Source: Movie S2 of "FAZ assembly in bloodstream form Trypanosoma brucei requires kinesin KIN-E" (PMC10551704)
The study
T. brucei is a single-celled flagellated parasite. Its flagellum is normally anchored along much of the cell body by the flagellum attachment zone; a dividing cell carries an old and a new flagellum. The authors use tetracycline-inducible RNAi to deplete KIN-E in bloodstream-form cells and examine the flagella, the attachment zone and cell division.

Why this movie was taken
It is a control for live imaging of flagellar motility in KIN-E RNAi cells. It shows one dividing cell of the parental line 90-13 (strain 427), with no KIN-E RNAi construct, in a glass-bottom dish. Single panel, transmitted light in greyscale, no fluorescent marker; the exact contrast method is not stated. Olympus IX71 microscope with sCMOS camera. The caption gives one frame every 20 ms, played at 25 frames/s (400 frames, about 8 s if so); the methods instead say 20 frames/s, so real timing is uncertain. No clock or scale bar is visible in the first and last frames.

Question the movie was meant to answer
How do the flagella and cell body of a dividing parental cell behave over a few seconds, as a baseline for comparison with KIN-E RNAi cells?

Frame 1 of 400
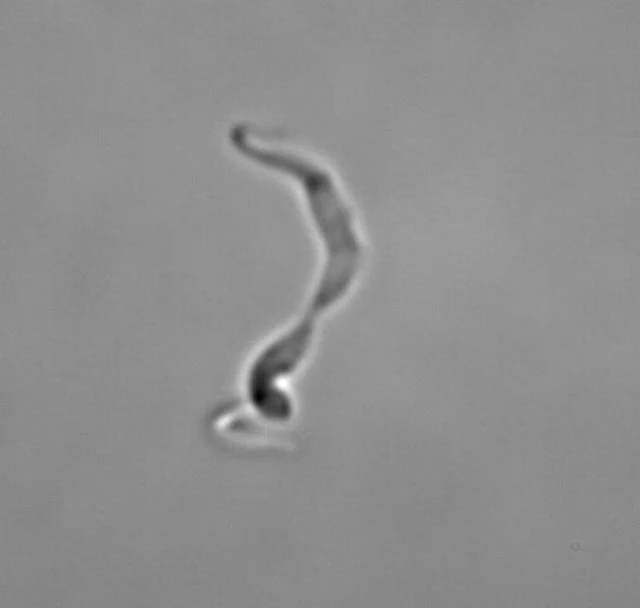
This is a dividing bloodstream-form trypanosome, apparently late in cytokinesis: two swollen body lengths lie end to end, joined by a narrow waist that is probably the last bridge between daughters. Known work shows the furrow cutting from the anterior end toward the posterior, between old and new flagella, leaving daughters briefly joined by their posterior ends and facing opposite ways. The layout fits that, since each body thins away from the waist into a slender process, one hooked at its tip, the other looped and partly out of focus. These are probably the anterior ends with their flagella, but one still frame cannot exclude a twisted body seen edge-on at the waist, nor say which flagellum is old.

Normally, dynein motors bend each axoneme, typically in waves running from tip to base. The attachment zone couples the flagellum to the body's microtubule corset, so the beat bends the whole cell. Here the flagella cannot be resolved along the bodies, as expected if they are held close, and the sharply curled daughter suggests bending forces reach its body. With KIN-E unperturbed, the movie asks how attached flagella move a dividing cell, the baseline for judging KIN-E-depleted cells.

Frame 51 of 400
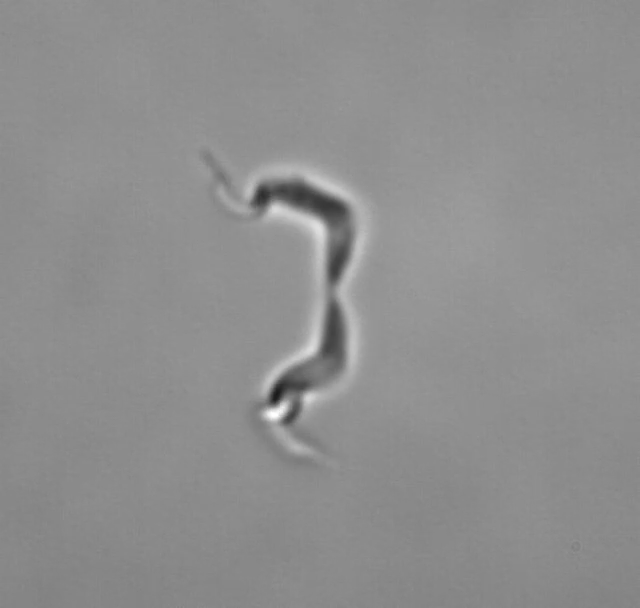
Both daughters are beating, and each flagellum throws its own half of the cell through large bends. In the hooked daughter, followed frame to frame, bends mostly arise a short way from the waist, run out along the thick body and leave through the slender anterior. Its axoneme therefore appears to drive base-to-tip waves, not the usual tip-to-base beat. The other daughter's bends also tend to move outward when it lies flat, but it often tilts end-on into a dark disc, so direction is less certain there. The halves are not consistently in step: at one point one daughter curls up end-on while the other stretches into an open wave.

The waist stays narrow as the bodies bend and roll, making a real cytokinetic bridge more likely than the edge-on twist I allowed earlier. The bridge and the body on either side stay almost straight, within about 20°, so it behaves as a stiff link more than a hinge, probably because bends begin where each flagellum starts. The pair barely travels, as expected if oppositely directed daughters oppose each other, though adhesion to the dish is not excluded.

The hooked daughter's body twice opens into two strands around a bright gap closed at both ends, probably body margins tilted out of focus. Thin tips extend beyond the bodies, with no lasting detached length.

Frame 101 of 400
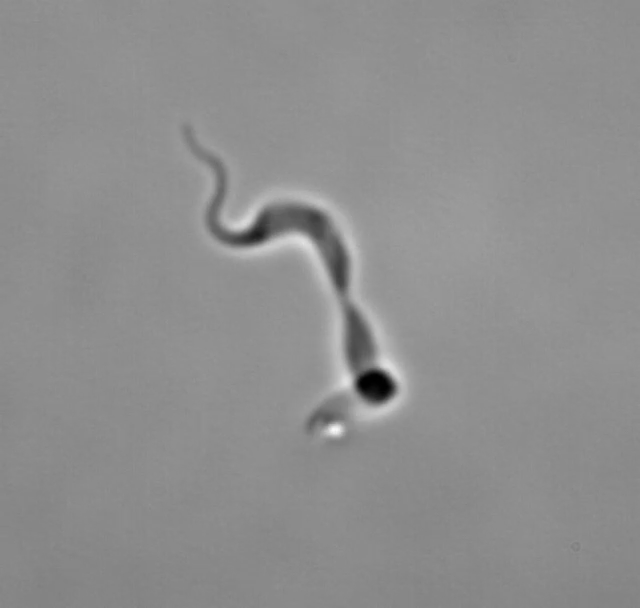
Both daughters keep beating, and the bends form one continuous series from the thick body into each slender anterior, as expected if the attachment zone transmits axonemal bending to the microtubule corset. In the arched daughter the direction is clear: each bend forms beyond the straight stretch beside the waist, travels outward and runs off the free tip, and a like bend follows after about 10 to 13 frames. This ends with a broad arch and an S-shaped tip.

The motion is three-dimensional. The other daughter repeatedly turns a body segment nearly end-on, appearing as a compact dark disc, then unfolds; when it lies flat, its hook also moves outward. Small bumps come and go on the flanks of both bodies, possibly the flagellum crossing the edge as each half rolls. From about frame 76 to 89 the arched daughter shows two thin strands around a gap that becomes very bright, then looks solid again; a whole body segment tilting out of focus is more likely than flagellar detachment.

The waist keeps its width and stays nearly straight, so abscission has not visibly advanced. The pair reorients with little net travel. Base-to-tip waves are known to drive trypanosomes backward (PMC3499580), so the joined daughters probably push against each other.

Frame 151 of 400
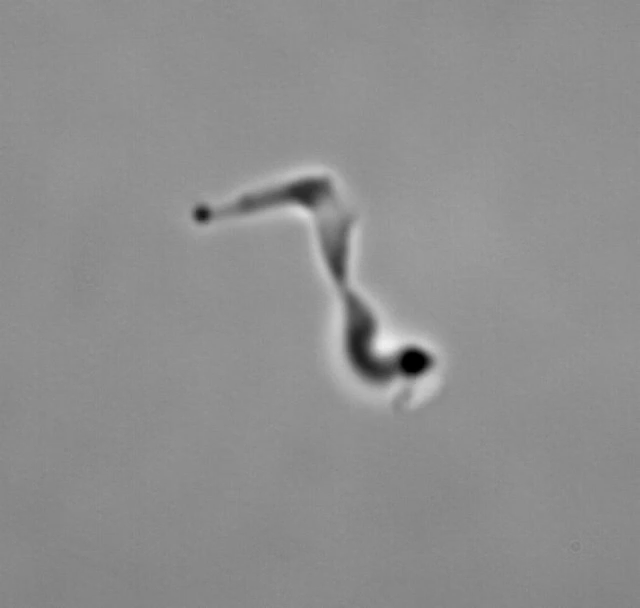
Both daughters now repeat a regular cycle of about 15 to 16 frames and keep a nearly fixed phase relation, so the whole pair returns to almost the same S-shaped wave. In each half the bends start beyond the straight stretch beside the bridge and run outward to the free tip. The ordered shapes between repeats show the bends travelling, with roll added. The daughter with the end-on disc unfolds into a zigzag or S, sends that bend out as a hook, then presents the disc again. Its sister alternates open waves with a coil in mid-body, and ends sharply kinked with its slender anterior pointing along the line of sight. The shared rhythm could come from mechanical coupling through the bridge, or from two similar beats that happen to match.

The sister again shows two strands around a gap (about frames 132 to 139), then becomes solid. The gap closes at both ends, so tilted, defocused body margins are likelier than a flagellum lifting away. Local separation cannot be excluded, but nothing stays detached.

The waist remains narrow and nearly straight, with no visible progress toward abscission. Thus normal beating repeatedly deforms both daughters without quickly breaking their bridge.

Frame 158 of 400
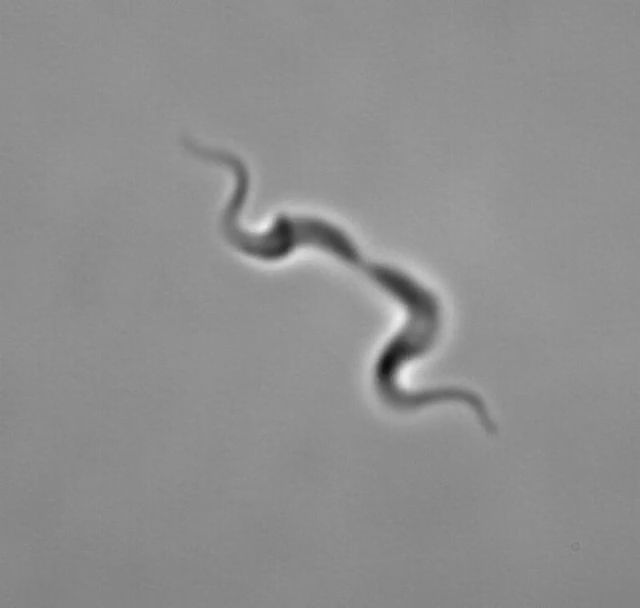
Both daughters unfold from steep three-dimensional bends into flatter S-shaped waves within the same couple of frames, then change shape more gradually. This continues the phase relation they held over the preceding rounds. Two independently driven axonemes could match by chance, but the bridge may also pass roll or torque between the halves. The daughter with the dark disc opens there into a long, slender anterior, confirming that the disc was a steeply tilted bend.

In that daughter the bend beside the bridge deepens and moves out along the thick body, a new opposite arch forms behind it, and the flagellar tip swings through a wide arc into a new hook. This order is base-to-tip: the bend starts near the bridge and reaches the free tip last.

Its sister again shows two strands, now around a slit at its sharp bend, which closes within a few frames as that segment flattens. Such rapid closure favours a rolling, defocused body or an attached flagellum over lasting detachment. The bridge reorients yet stays intact and nearly straight.

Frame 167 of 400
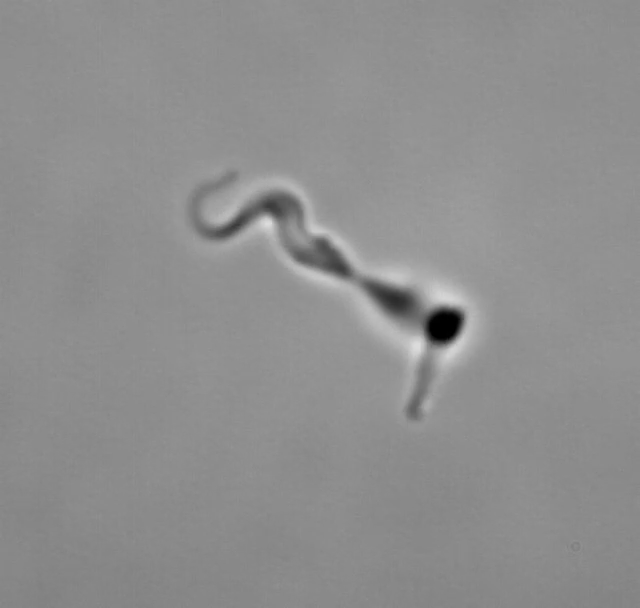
Both axonemes send bends outward, from the bridge side of each body toward the free flagellar tip. In the sister, the daughter that had the sharp mid-body kink, the kink relaxes into an arch that shifts away from the waist, the outermost bend runs into the tip as an open hook, and a new opposite bend forms beside the waist. In the disc daughter, the outer bends also run toward the tip as the bend near the waist tilts into a dark disc, leaving a straight anterior with a blunt end, probably a hook seen end-on.

Base-to-tip waves are a known alternative mode in trypanosomes, linked to tumbling and backward swimming (PMC4752354), and they often form large, hook-like bends (PMC3499580), as here. Roll and foreshortening may exaggerate the shift. If the direction is real, the opposed daughters probably push toward each other. The bridge remains intact, and the new notch and bump beside it in the sister may be the attached flagellum crossing the body edge.

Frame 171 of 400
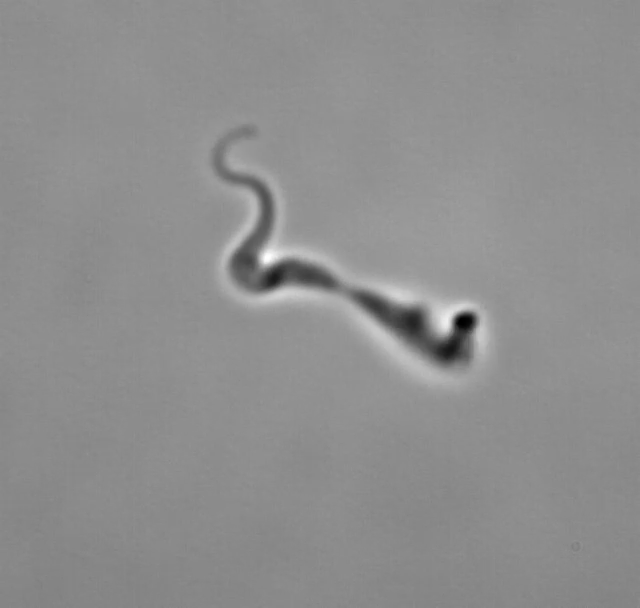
Both axonemes still drive bends outward, from the bridge toward the free flagellar tip. In the sister, which faces us side-on, this can now be followed continuously: the bend nearest the waist deepens and travels away along the thick body, the arch ahead of it moves into the slender anterior, and the terminal hook shortens. Several bends shift in order over only four frames, which strengthens the base-to-tip reading, though body roll may add to the shift.

The notch and bump beside the bridge, which I attributed to the flagellum crossing the body edge, merge smoothly into this deepening bend and a new opposite arch behind it, so they were probably mainly the start of the next wave.

The disc daughter's anterior shortens to a bright point and vanishes, most likely because it swings toward the line of sight, not because it contracts. Its end-on bend then opens into an upturned hook farther from the waist, consistent with outward travel. The bridge stays intact.

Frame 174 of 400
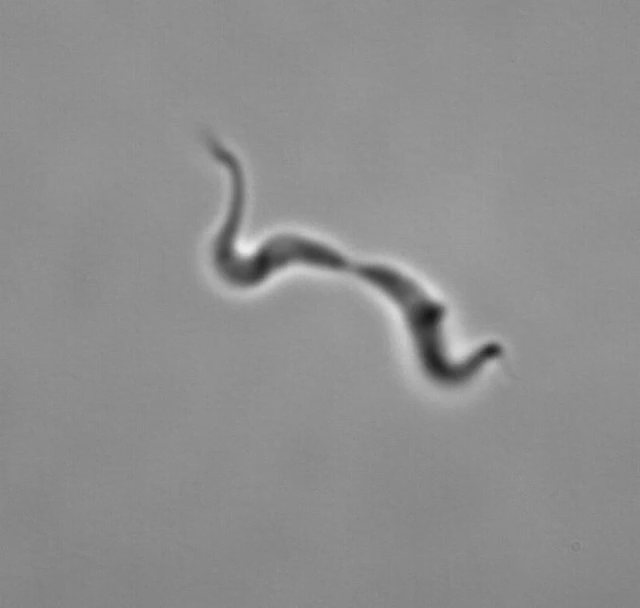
Both axonemes continue to drive bends from the bridge toward the free tips. In the sister, whose waves I followed, the terminal hook swings open most sharply in the first frame step, then flattens into a small kink near the tip, as if the bend is running off the end of the flagellum. Behind it, the sharp body bend broadens and shifts slightly outward, and the arch next to the waist grows.

The disc daughter's dark end lengthens into a slender, upturned anterior with a faint filament beyond it, probably its free flagellar tip leaving focus. This supports the tilt explanation for its earlier disappearance. Its trough also moves away from the waist as a new arch forms behind it. The dark flank knob persists at that arch and could mark the attached flagellum crossing the edge or leaving its pocket, though a local fold is possible.

Both halves arch to the same side as the intact bridge shifts that way, fitting mechanical coupling across it.

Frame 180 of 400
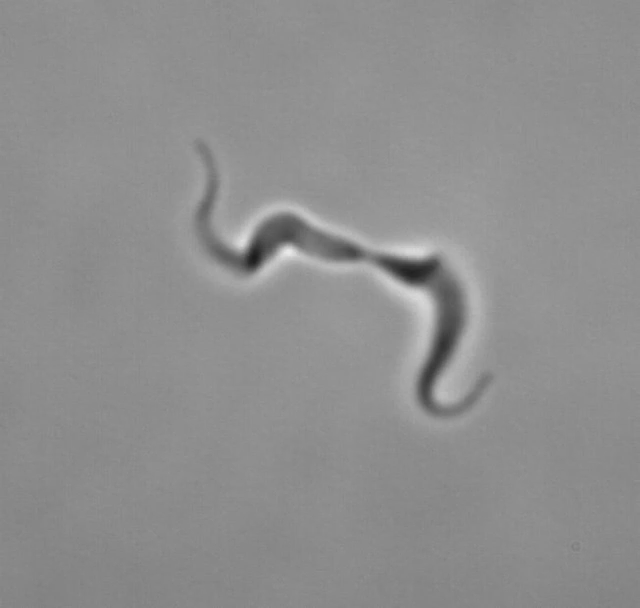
Both axonemes still drive bends from the bridge toward the free tips. In the sister, the arch beside the waist steepens and moves outward, and the body bend ahead of it passes into the slender anterior. Its tip first curls into a fresh hook and then swings out nearly straight, probably as the next bend reaches the flagellar end.

In the disc daughter, the foreshortened anterior emerges as a slender hook, so this half is flattening into the focal plane. Its trough moves farther from the bridge, while a sharp new corner forms near the waist. The flank knob fades as the body unfolds, fitting an attached flagellum rolling off the edge, or a relaxing fold; it cannot be assigned to the flagellar pocket.

Both halves slow mid-interval, with frame-to-frame change falling to a little over half, then speed up together. Neither stops, so this is not a repeated frame, but uneven frame timing remains possible and the match alone is weak evidence for mechanical coupling. The bridge stays intact.

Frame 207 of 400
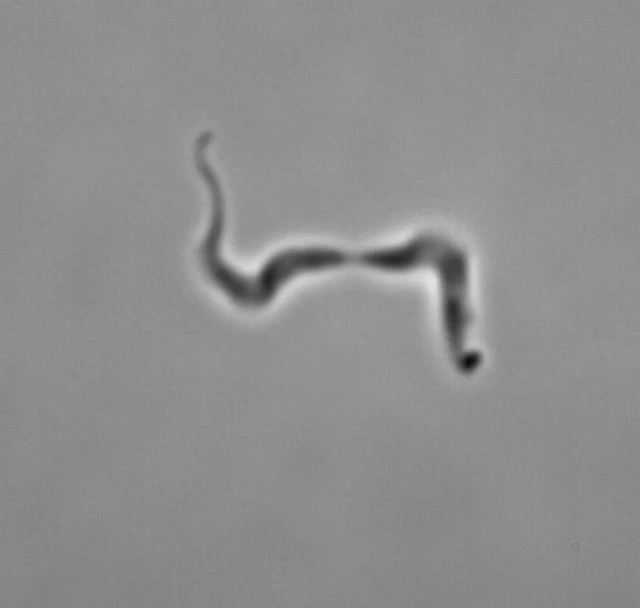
The daughter with the end-on disc runs through a nearly repeating cycle. A steep dark bend forms near the bridge and shifts outward as the terminal hook straightens, then the body squares into a corner with its anterior foreshortened. The sequence recurs after about 13 to 14 frames, and its intermediate shapes form a base-to-tip series, with body roll added. Uncertain timing rules out a frequency in hertz and leaves one serious alternative: at the methods' 20 frames/s, the usual fast tip-to-base beat, about 18 Hz in other work (PMC3499580), could alias into slow outward waves like these. At the caption's 20 ms it could not, and the sharply imaged tips favour truly slow motion.

Its sister is slower and less regular, replacing the arch beside the bridge with an opposite bend, so the halves have lost their shared rhythm. Its body also becomes a pale double outline, closed at both ends, while its anterior blurs, then turns solid again. The two strands are therefore more likely the two margins of a body lifted out of focus than a flagellum apart from it.

The sister's apparently isolated dot is probably a segment of its anterior seen end-on, since a continuous anterior returns. The bridge remains intact.

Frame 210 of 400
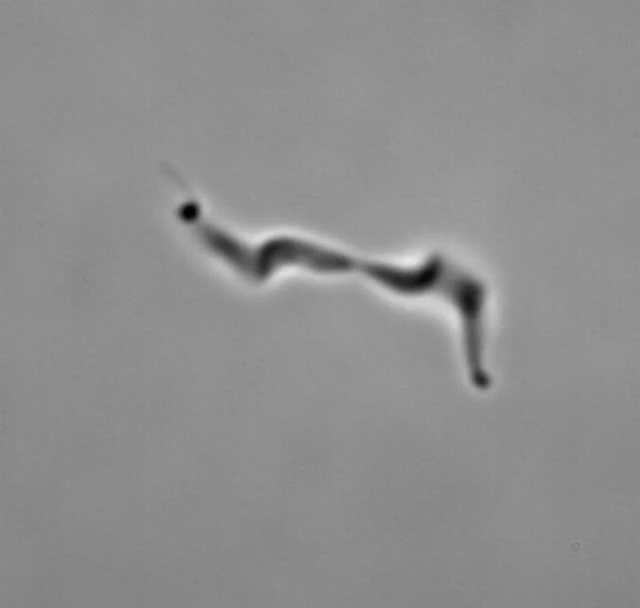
The daughter with the repeating cycle starts another round. From its squared, foreshortened pose, a trough deepens beside the bridge and ends in a steep dark bend, while the older corner shifts outward and the anterior's end-on spot opens into a short hook. This order supports base-to-tip bends, though the pale segment between the two bends shows the body also tilts out of focus.

The sister's slender anterior swings out of the focal plane, fading fastest in the first step. A dense spot forms where the body narrows into it and creeps outward, with a faint filament continuing beyond, so this spot is a steep bend partway along a continuous anterior, not its tip. Nearer the bridge, its trough sharpens without clearly travelling.

The two halves now curve to opposite sides and the pair tilts together. The bridge and the body beside it stay almost straight, so the halves bend to the same or opposite sides beyond a stiff link that does not fix their phase.

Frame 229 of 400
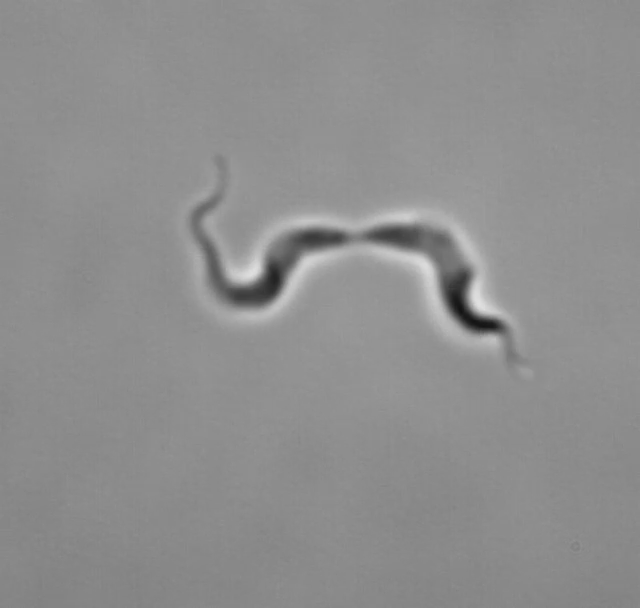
The daughter with the repeating cycle completes another base-to-tip round. A steep dark bend next to the bridge travels out along the body while the anterior hook ahead of it straightens, and after about 13 frames the daughter is back in almost the same squared pose. The smooth, ordered intermediates fit a truly slow wave, though they cannot by themselves exclude the aliasing I raised. The next round starts on time but looks different: the bend beside the bridge stays flatter, the compact dark spot appears briefly at the corner farther out instead, and a thin free tip extends beyond it. Bend travel therefore recurs more faithfully than body tilt.

The sister's anterior stays out of focus at first. Its body beside the bridge then briefly becomes a pale double outline and resolves into a solid new trough as the anterior reappears, fitting a rolling body rather than a detached flagellum. That trough sharpens, then broadens outward as an opposite arch forms behind it, restoring clear base-to-tip travel here too.

Both halves end arched to the same side of the bridge, having been opposed at the start, so their relative phase is drifting: the sister's round takes nearly twice as long as its partner's. The bridge remains intact, without convincing further thinning.

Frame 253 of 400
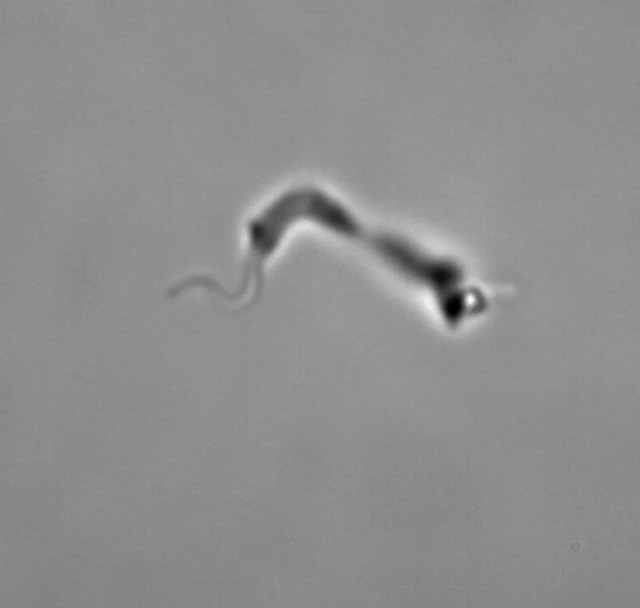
Both axonemes still send bends from the bridge toward the free tips, but body tilt increasingly reshapes how they appear. In the less regular sister, the arch beside the bridge sharpens into a corner and moves outward. A trough forms behind it, travels outward in turn, and a new arch replaces it, a sequence lasting roughly 20 frames.

The pale double outline appears first beside the bridge, then at mid-body, then where the body narrows, and finally along the base of the slender anterior, where the strands rejoin in a single filament. This fits a bend leaving the focal plane as it travels, so it probably reflects the wave as well as body roll. Brief flagellar separation remains possible in the last pose, though not lasting detachment.

Its partner nearly regains its earlier arched pose after 12 frames, then folds steeply. The dark disc returns and becomes a dark knot beside a bright-centred ring, probably a segment seen end-on, with a faint tip beyond. The bridge blurs but still links both halves; abscission is not evident.

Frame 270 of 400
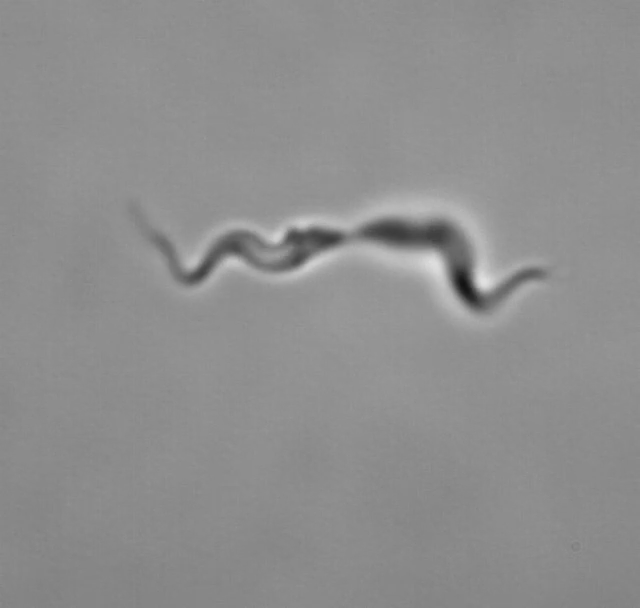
Both axonemes still drive bends from the bridge toward the free tips, but the daughter with the repeating cycle now takes a slower round. A trough forms beside its bridge and moves outward through the body as a steep dark disc forms and holds almost still. The disc then unfolds within about three frames into a long, hooked anterior, so the knot and ring were strongly tilted, not lasting, coils. The trough reaches the narrowing body with a new arch behind it, but after 14 frames no new trough has followed, so the 12 to 13 frame cycle is not fixed.

During that hold the sister keeps changing, which argues against a simple timing stall. Its flank knob moves away from the bridge, disappears, and another forms nearer the bridge, so it marks a passing bend, fold or flagellar crossing, not a fixed structure such as the pocket.

The sister's anterior strands rejoin quickly. Its mid-body then pales and shows two strands around a slit, where roll or brief flagellar separation both remain possible. The bridge stays narrow and continuous.

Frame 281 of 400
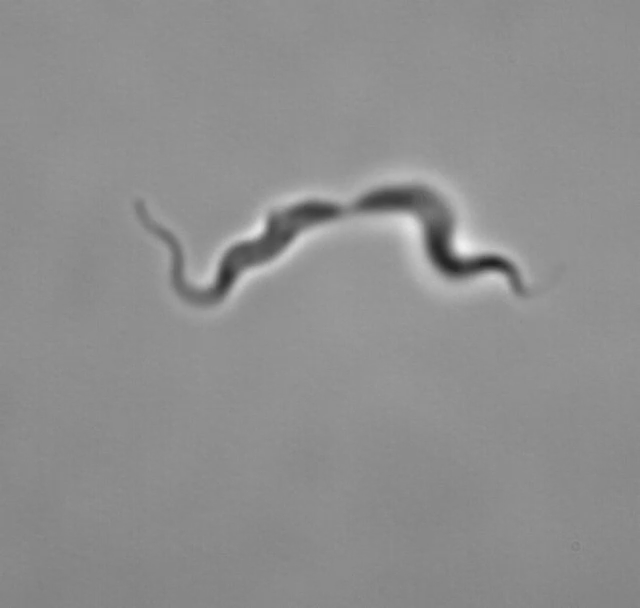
Both axonemes keep sending bends from the bridge toward the free tips, and the repeating daughter now starts the trough that was overdue. A compact dark bend appears beside its bridge, then opens quickly into a trough that moves down the thick body. The corner ahead passes into the anterior, and the older trough tightens into a hook and runs toward the tip, where a faint curled filament, probably the free flagellum, tilts in and out of focus. The late round therefore looks like a delay in bend initiation or body roll, not a halted or reversed beat.

In the sister, the mid-body trough travels into the anterior while the outer trough runs off the tip. Its slit closes within two frames, then the body shows a pale interior between continuous margins, making roll or defocus likelier than flagellar separation. A knob re-forms near the bridge and shifts outward, again fitting a passing bend or flagellar crossing.

Both halves now arch to one side, carrying the narrow bridge with them; it still links them.

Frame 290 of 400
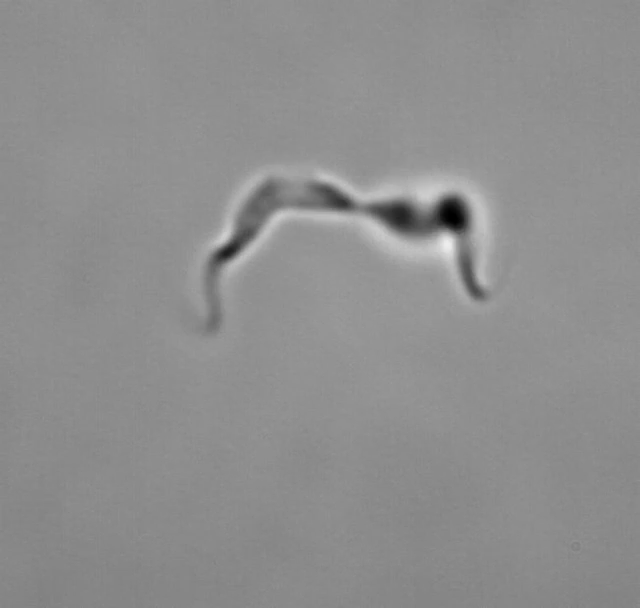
Both axonemes keep driving bends from the bridge toward the free tips, and the daughter with the repeating cycle begins its next round. Its trough leaves the thick body, enters the slender anterior as a hook and shrinks toward the tip. The arch behind it travels little; it squares into a corner and then darkens into the compact disc, probably as that body segment tilts toward the line of sight. A shallow opposite trough has meanwhile formed beside the bridge, so the delayed round has been followed by a new bend.

The sister's bends also run outward. Its flank knob moves away from the bridge and merges into a notch where the body narrows, again fitting a passing bend. Its body then arches and pales between two margins while its anterior fades, suggesting roll out of focus rather than flagellar separation.

The halves briefly become near-mirror arches, then diverge as the new trough appears, so their phase is still not locked. The bridge remains narrow and continuous.

